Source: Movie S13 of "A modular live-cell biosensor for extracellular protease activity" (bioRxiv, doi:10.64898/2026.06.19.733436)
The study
The authors build genetically encoded biosensors (eNRGies) for proteases acting at the cell surface. The sensor spans the plasma membrane, with mEGFP outside, a protease cleavage site, and FusionRed (FR) with a nuclear localisation signal inside. By design, cutting the site releases mEGFP; γ-secretase then frees FR from the membrane so that it can enter the nucleus.

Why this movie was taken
To follow a sensor for the sheddase ADAM17 in single cells through mitosis; no stimulus is described. Three column blocks, left to right: HEK293T with a sensor lacking a cleavage site ("No site"), HEK293T with the TGFα cleavage site, and ADAM17-knockout HEK293T with the TGFα site. The six rows are six different examples of each. Each block shows an overlay (mEGFP cyan, FR magenta), then mEGFP and FR alone in grey. Spinning-disk confocal, 10 min per frame, printed clock 0 to 590 min. Scale bars 10 µm.

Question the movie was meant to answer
Does the location of mEGFP or FR change as cells go through division, and does this differ between the three cell lines?

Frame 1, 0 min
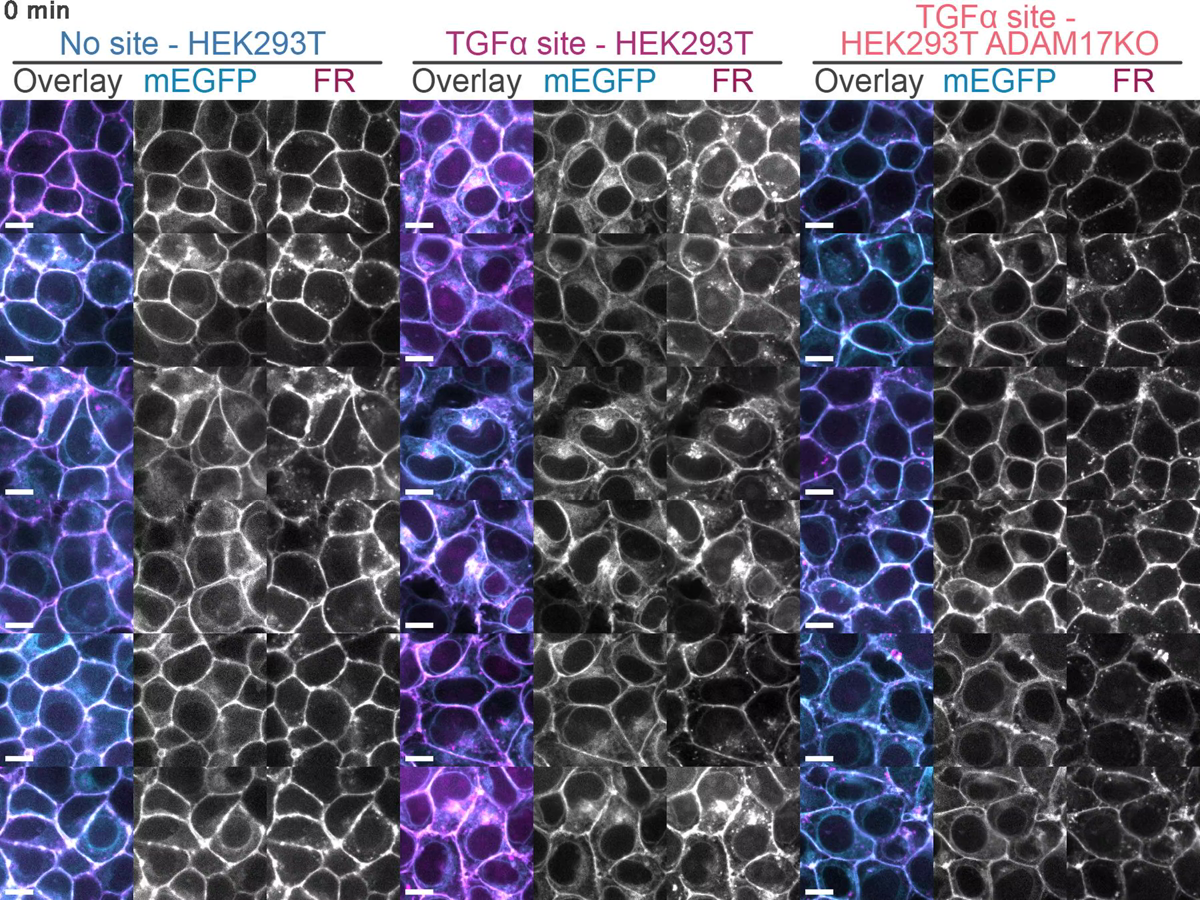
These HEK293T cells carry a membrane-spanning sensor made in the ER and sent through the Golgi to the cell surface. ADAM17 is a membrane-anchored sheddase, known from other work to release TGFα and other EGFR ligands. If it cuts the TGFα site, mEGFP should be lost outside, and γ-secretase can then free FR to enter the nucleus. The no-site sensor tests whether signal moves without cleavage at that site, and the knockout tests whether movement needs ADAM17. Division complicates the readout: nuclear envelope breakdown should mix any nuclear FR into the cytoplasm, whatever the protease is doing.

Most cells now look to be in interphase, packed together with large intact nuclei. In no-site and knockout cells, intact sensor probably dominates, because mEGFP and FR both outline the cell borders and FR is mostly low in nuclei. Wild-type cells with the TGFα site hold more sensor inside, around the nuclear envelope, in ER-like haze and in bright clusters beside indented nuclei, probably Golgi. Several of their nuclei also contain faint, diffuse FR, consistent with some basal cleavage, though expression varies between cells. FR-rich puncta, conspicuous in many knockout cells, may be endosomes or lysosomes carrying internalised sensor.

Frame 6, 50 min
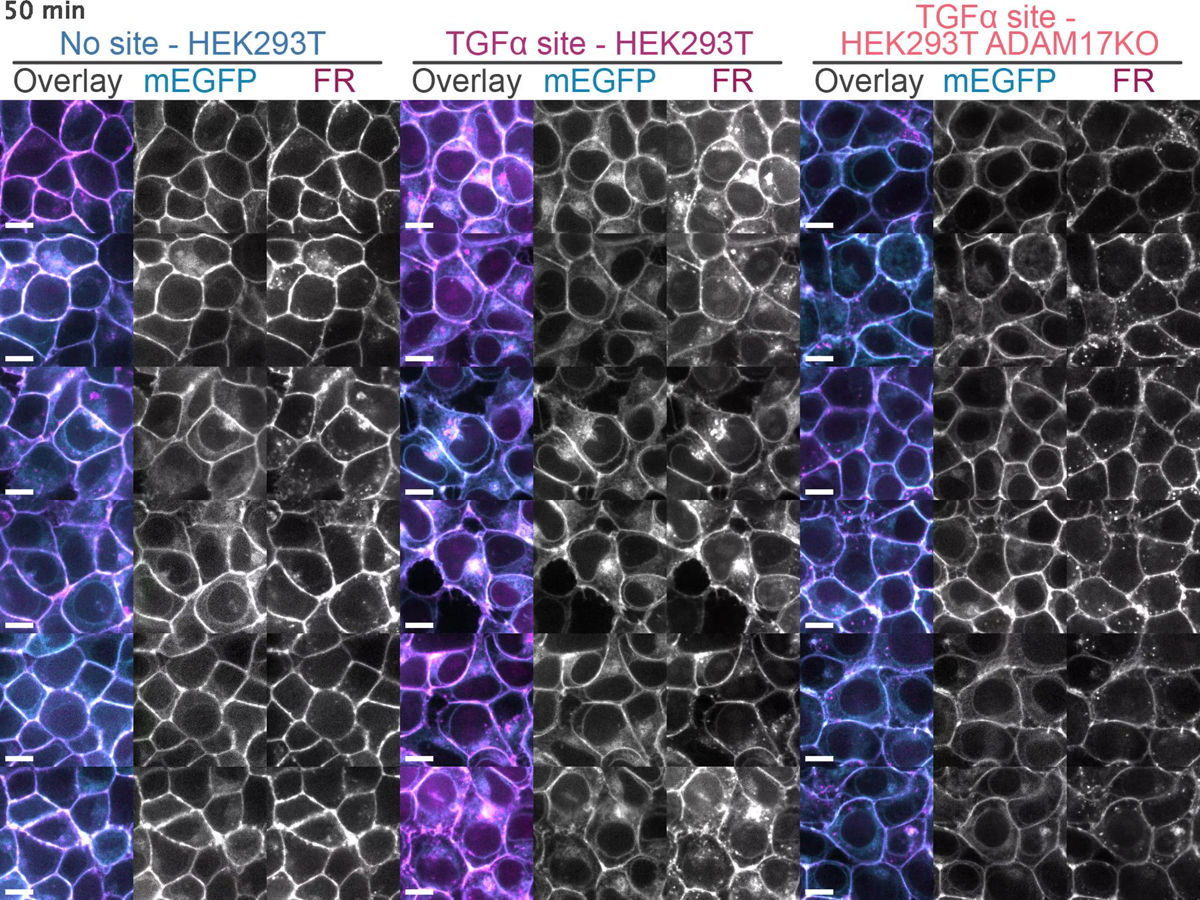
Two control cells enter mitosis in this interval. In the sixth no-site example, a cell with a clear nucleus at 10 min loses its nuclear outline by 20 min and rounds up by 40 min. By 50 min it is smaller, so it has probably divided with one daughter outside this plane. In the second knockout example, a cell swaps its dark nucleus for granular, mEGFP-bearing contents by 30 min and stays spherical to 50 min. That fits envelope breakdown with mitotic rounding, in which cortical actomyosin tension and osmotic pressure make a cell spherical. In both cells mEGFP and FR stay together at the rim, so opening the nucleus has not visibly separated the two halves of the sensor.

In the third wild-type TGFα-site example, the bright juxtanuclear compartment, compact at first, has become a looser group of FR-rich clumps by 40–50 min as the nucleus loses its deep indentation. The Golgi may be loosening, though endosomes or a change of focal plane could look similar.

Several wild-type nuclei keep their faint FR, while no-site and knockout nuclei mostly stay dark. That difference therefore exists before division, consistent with basal ADAM17 cleavage.

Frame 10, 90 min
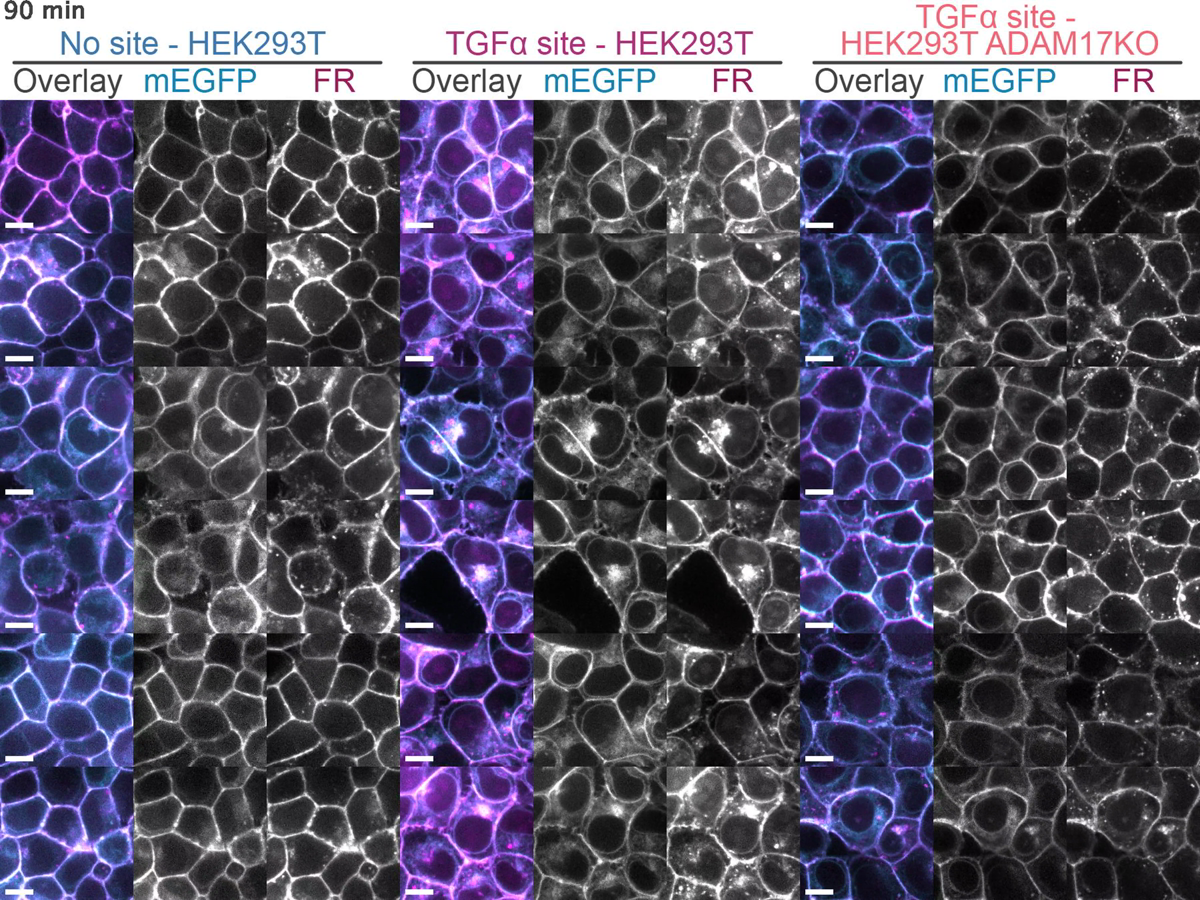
The second-example knockout cell leaves mitosis. It blebs at 60 min, is smaller by 70 min with a folded membrane inside, and has a smooth nuclear outline by 90 min, as expected when ER-derived membrane rebuilds the envelope. Its sister is not traceable, but this sequence fits division. The new nucleus stays dark while FR remains at the surface and in puncta, so passing through mitosis does not by itself send FR to the nucleus.

Two neighbouring no-site cells in the fourth example enter mitosis. Both have enclosed nuclei at 60 min; by 70 min the outlines are gone and the cells are round, and by 80–90 min a darker band, probably aligned chromosomes, crosses one. Both labels stay at their rims.

In the third wild-type TGFα-site example, the loose clumps stay beside the nucleus, which regains a deep indentation. That argues against premitotic Golgi breakup. mEGFP stays centred on the Golgi-like area while FR marks surrounding clumps more strongly. Some are probably endosomes or lysosomes, where mEGFP faces the acidic lumen and FR the neutral cytosol, so FR-rich puncta need not mean cleavage.

Several wild-type nuclei keep diffuse FR and knockout nuclei stay mostly dark.

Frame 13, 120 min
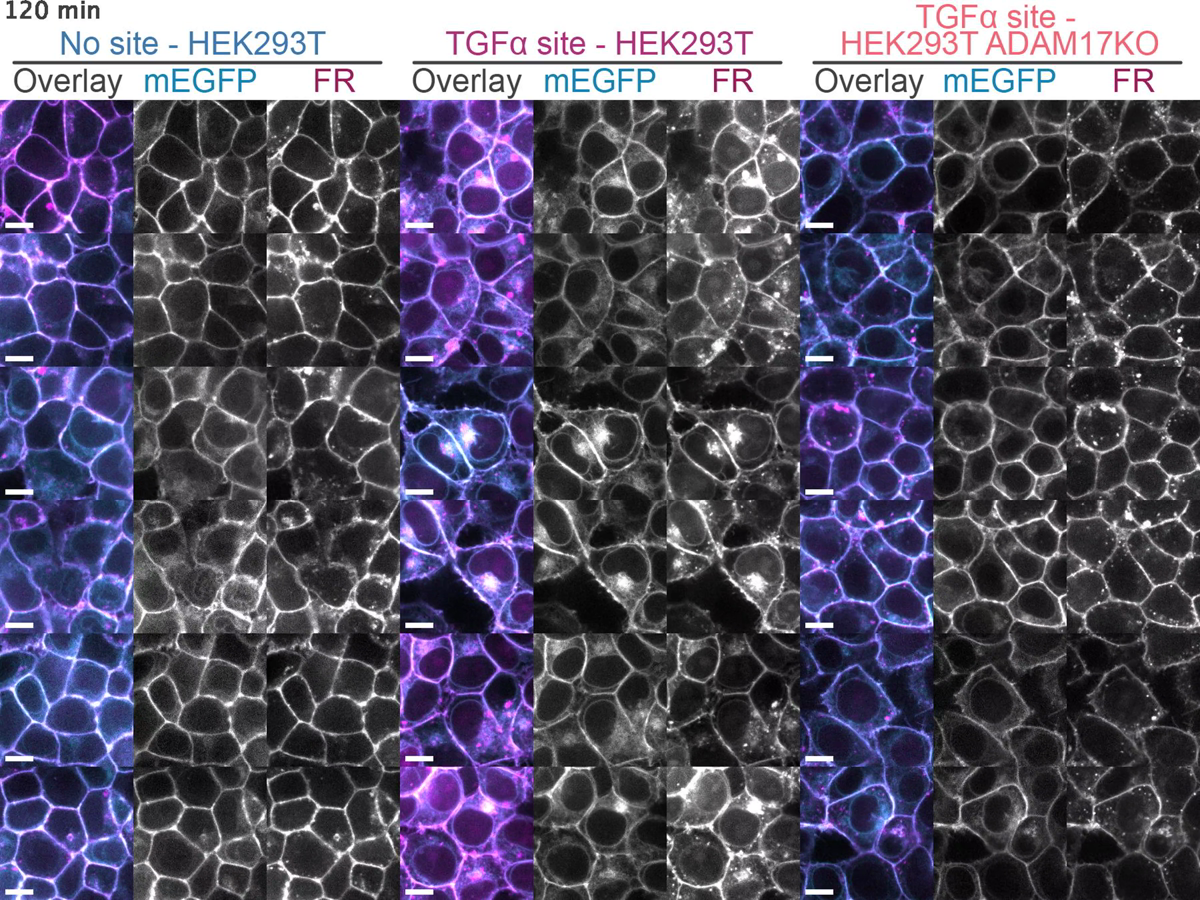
No-site cells complete division without gaining nuclear FR. In the fourth example, one round cell becomes two small cells at 110 min. Its neighbour loses its round form by then and at 120 min holds folded membranes, probably re-forming nuclear envelopes. Both labels stay at the surfaces and no FR collects in the new interiors.

A knockout cell in the third example enters mitosis. Its outline becomes circular by 110 min, mEGFP and FR both form a rim around hazy contents, and its large, dark nucleus is no longer distinct. That is expected once the nuclear envelope opens and the cortex stiffens. Its sensor stays largely at the surface, with FR-rich puncta along or near the rim.

The third wild-type TGFα-site pair remains in interphase, with deeply indented nuclei still enclosing bright Golgi-like clusters. In the fourth wild-type example, cells shift around the cell-free gap, and their free edges carry sensor-rich points that are probably small protrusions or retraction fibres. Diffuse FR persists in wild-type interphase nuclei and rises at most slightly, so no burst of cleavage is evident before these cells divide.

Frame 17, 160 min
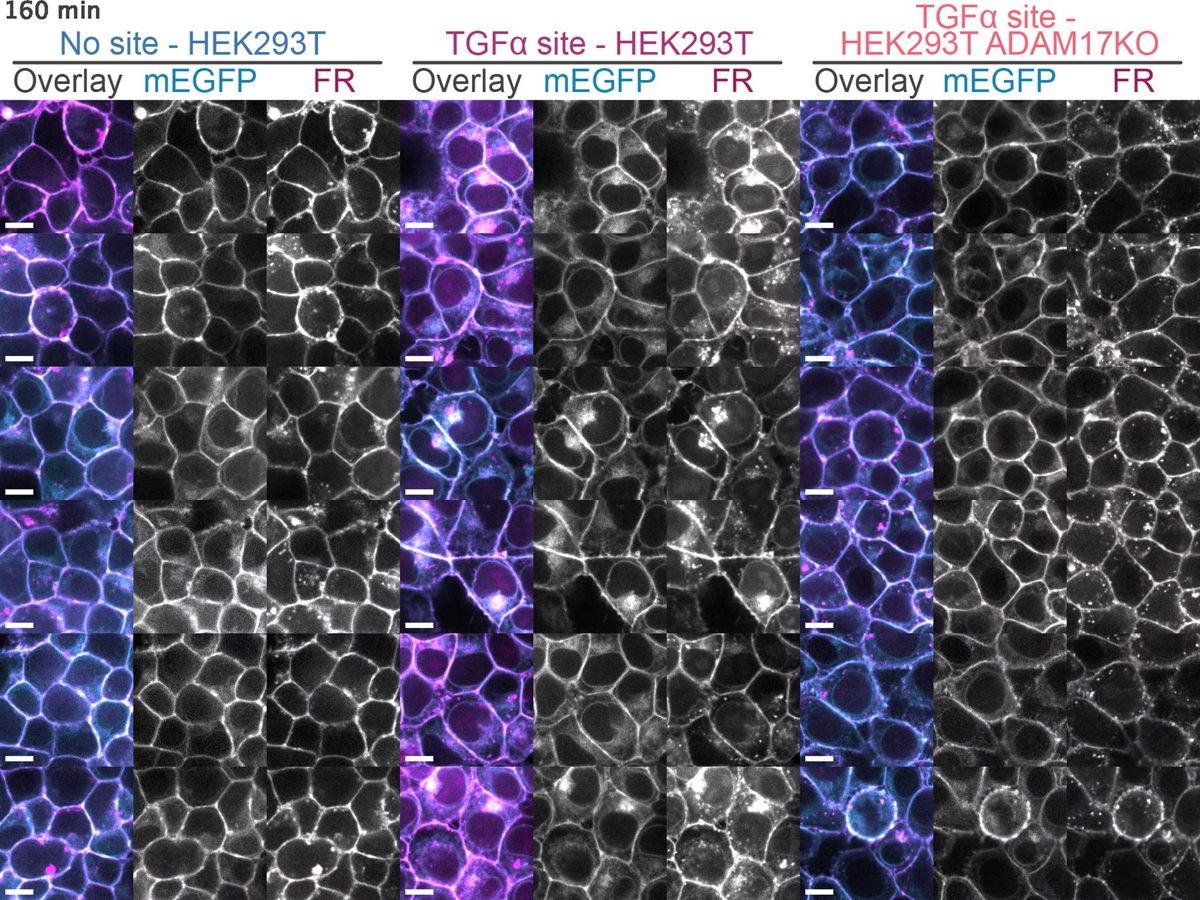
Control cells pass through several divisions with both halves of the sensor still together at the surface. The third-example knockout cell splits between 130 and 140 min, when its place is taken by a cell about three-quarters its width with a nucleus re-forming inside. A neighbour beside it has become a granular sphere by 150 min. In the sixth no-site example, another cell is spherical by 140 min and pinched in the middle at 160 min. No diffuse FR fills a new control nucleus.

In the sixth knockout example, a cell still has an enclosed nucleus at 140 min. By 150 min hazy, granular contents have replaced it, and by 160 min the cell is spherical, so the envelope opens within about 10 min. Its mEGFP and FR are both strong at the rim, probably helped by membrane gathering as the cell retracts. A no-site cell in the second example has also rounded by 160 min, with the same rim.

Wild-type cells in the third and fourth examples remain in interphase. Their nuclei are enclosed and hold diffuse, patchy FR beside Golgi-like clusters.

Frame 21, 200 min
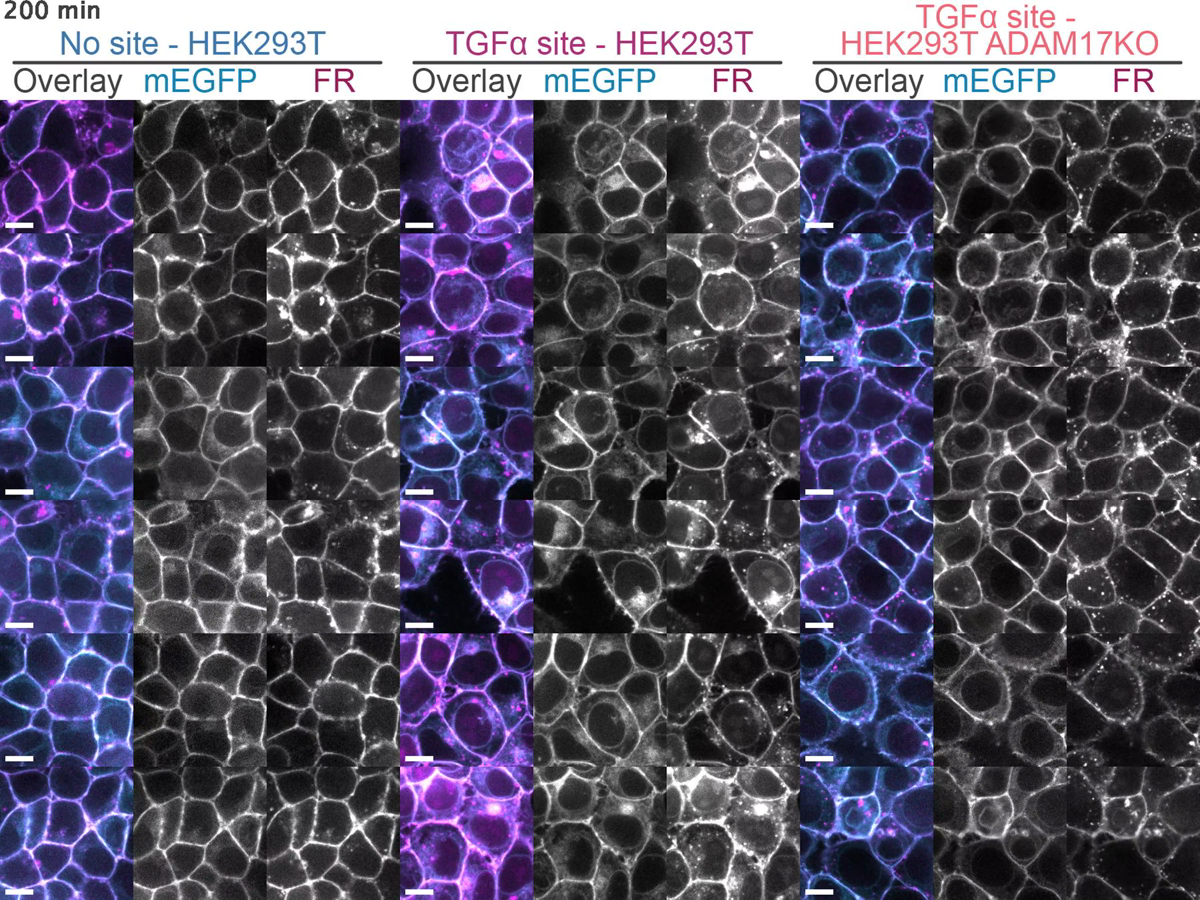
A wild-type TGFα-site cell in the second example enters mitosis, the first clear entry in that line. Through 180 min its nucleus stays enclosed and holds diffuse FR. By 190 min mEGFP- and FR-bearing haze has moved into the nuclear area, and by 200 min the cell is nearly round. This fits envelope breakdown within about 10–20 min, with soluble FR spreading into the cytoplasm while intact sensor stays on the plasma membrane and in displaced ER. FR losing its nuclear confinement at this step is mixing and does not itself show cleavage. A cell in the first wild-type example follows: its nucleus is indented at 190 min and has broken up by 200 min.

Control divisions continue. The sixth no-site cell is two cells by 170 min. The second round knockout cell in the third example gives way to small, hazy profiles by 180 min. The sixth-example knockout cell stays round to 170 min, then narrows and leaves smaller profiles, so it probably divided, although I cannot resolve a clear furrow. In all three, both labels stay along the borders, with FR-rich puncta inside. The round no-site cell in the second example has not yet divided.

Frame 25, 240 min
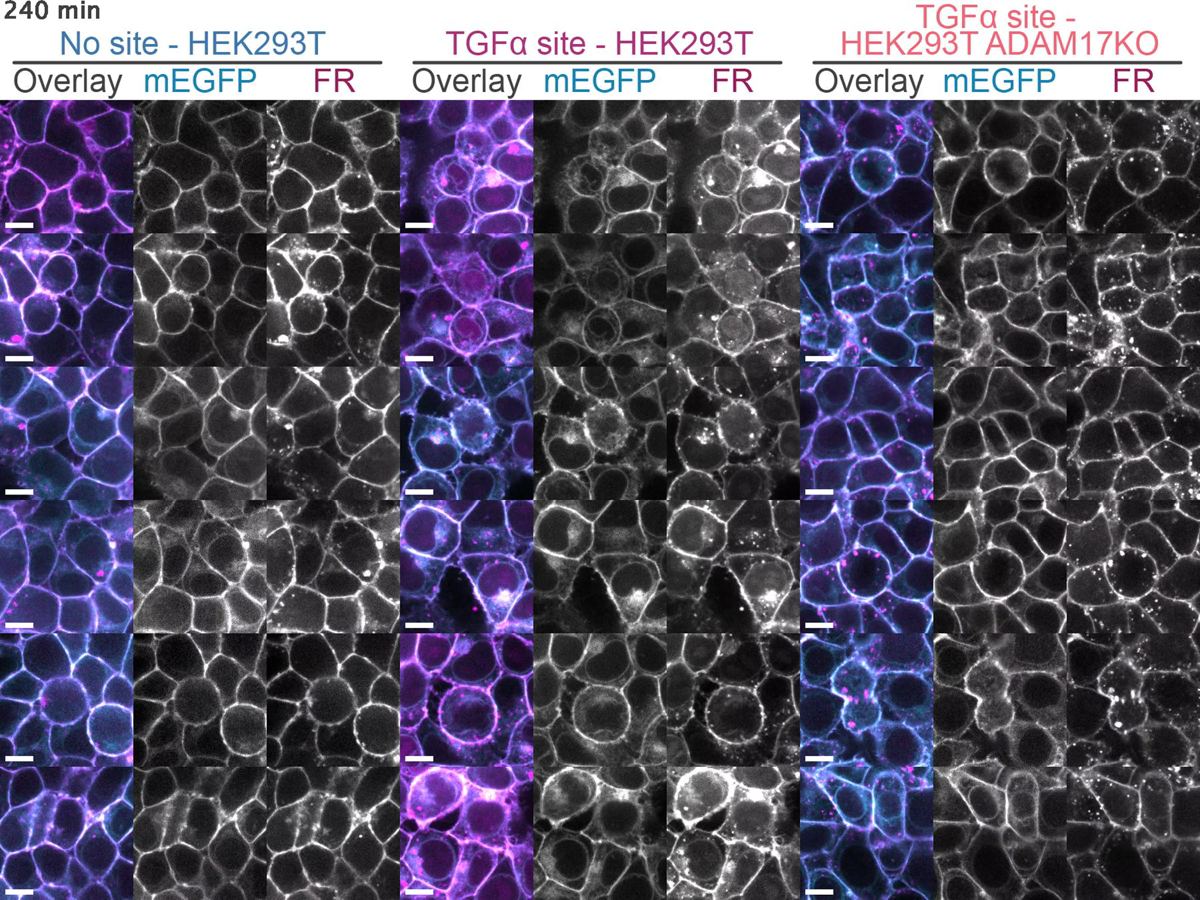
Mitosis runs to completion in the wild-type TGFα-site line. In the second example, the cell that opened its nucleus by 190–200 min becomes two small round daughters by 230 min, and by 240 min FR fills their interiors while mEGFP mainly outlines membranes. The first example also splits by 230 min. Soluble FR is probably returning through its localisation signal to re-forming nuclei. In the second-example cell, diffuse FR at 210–220 min stays close to its earlier nuclear level although it should now be diluted through the whole cell. Unresolved membrane may contribute, but new cleavage around mitosis becomes plausible.

In the third example, a cell loses its FR-containing nucleus by 220 min, with mEGFP-bearing membrane, probably ER, invading the space, then becomes a sphere edged with retraction fibres. The fifth follows: its juxtanuclear cluster disperses by 230 min, and by 240 min membranes surround a dark centre, probably the chromosome and spindle region.

Controls differ. The second no-site cell lengthens at 210 min and is two cells by 220 min, with dark interiors. The fifth knockout cell rounds by 220 min and is furrowed at 240 min, with mEGFP at its surface and FR in puncta.

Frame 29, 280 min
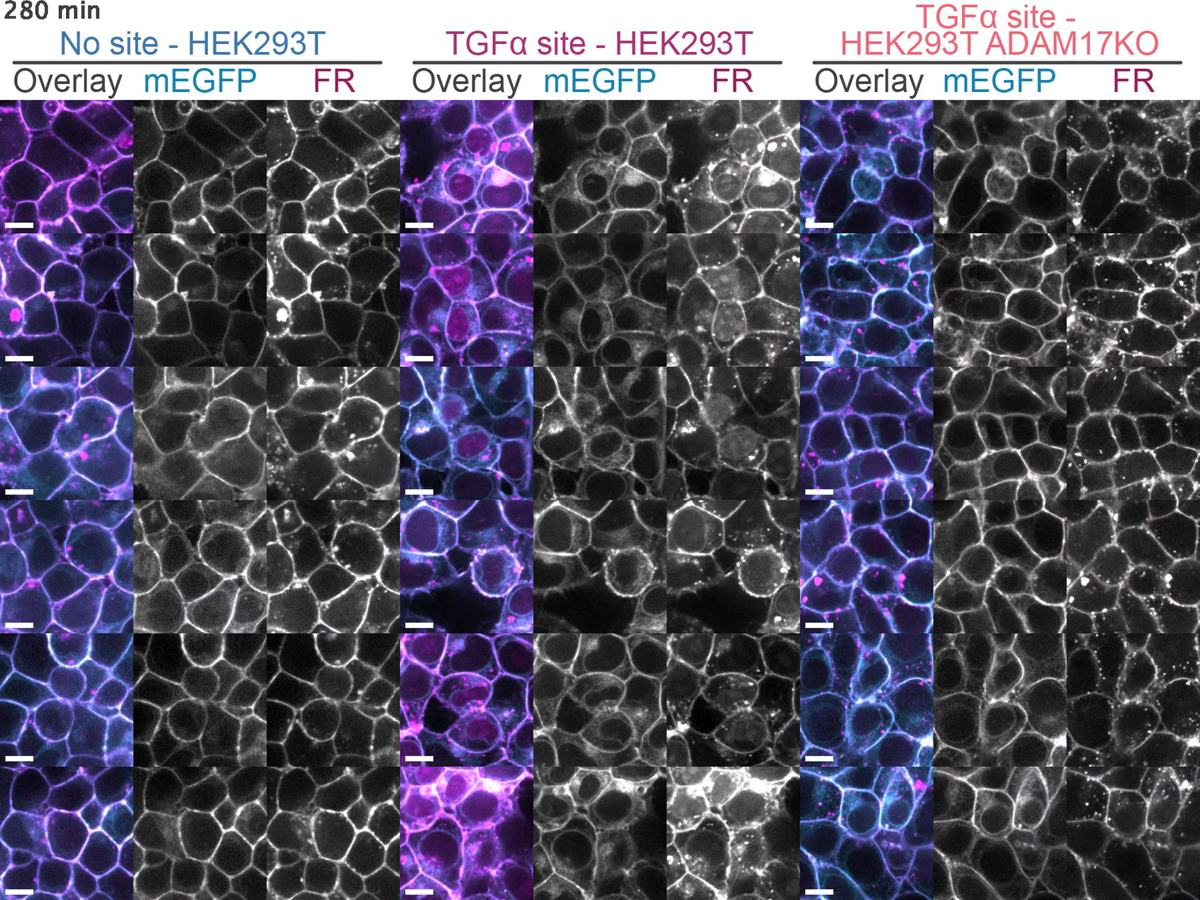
Wild-type TGFα-site daughters rebuild nuclei and concentrate soluble FR inside them. In the third example, the mother has split by 250 min. FR fills one small daughter nucleus from 260 min and both by 280 min, inside an mEGFP-marked rim, probably ER and nuclear envelope. The fifth divides by 260 min and its daughters regain nuclear outlines by 270–280 min, with FR clearest in one. FR also stays nuclear in the first and second examples' daughters, and the sixth produces a similar pair. In the second and third examples FR is already brighter than it was in the mother's nucleus. Import into smaller nuclei would concentrate a fixed pool, but new cleavage could add to it.

In the fourth example, a nucleus still enclosed at 260 min is gone by 270 min, as its Golgi-like cluster disperses and the cell rounds.

Controls divide alongside them. A third-example no-site cell is spherical by 250–260 min and pinched at 280 min, the first knockout cell is pinched at 270 min, and the fifth knockout's daughters spread. Their interiors stay nearly free of diffuse FR. Division alone therefore does not supply nuclear FR; the pool needs both the site and ADAM17.

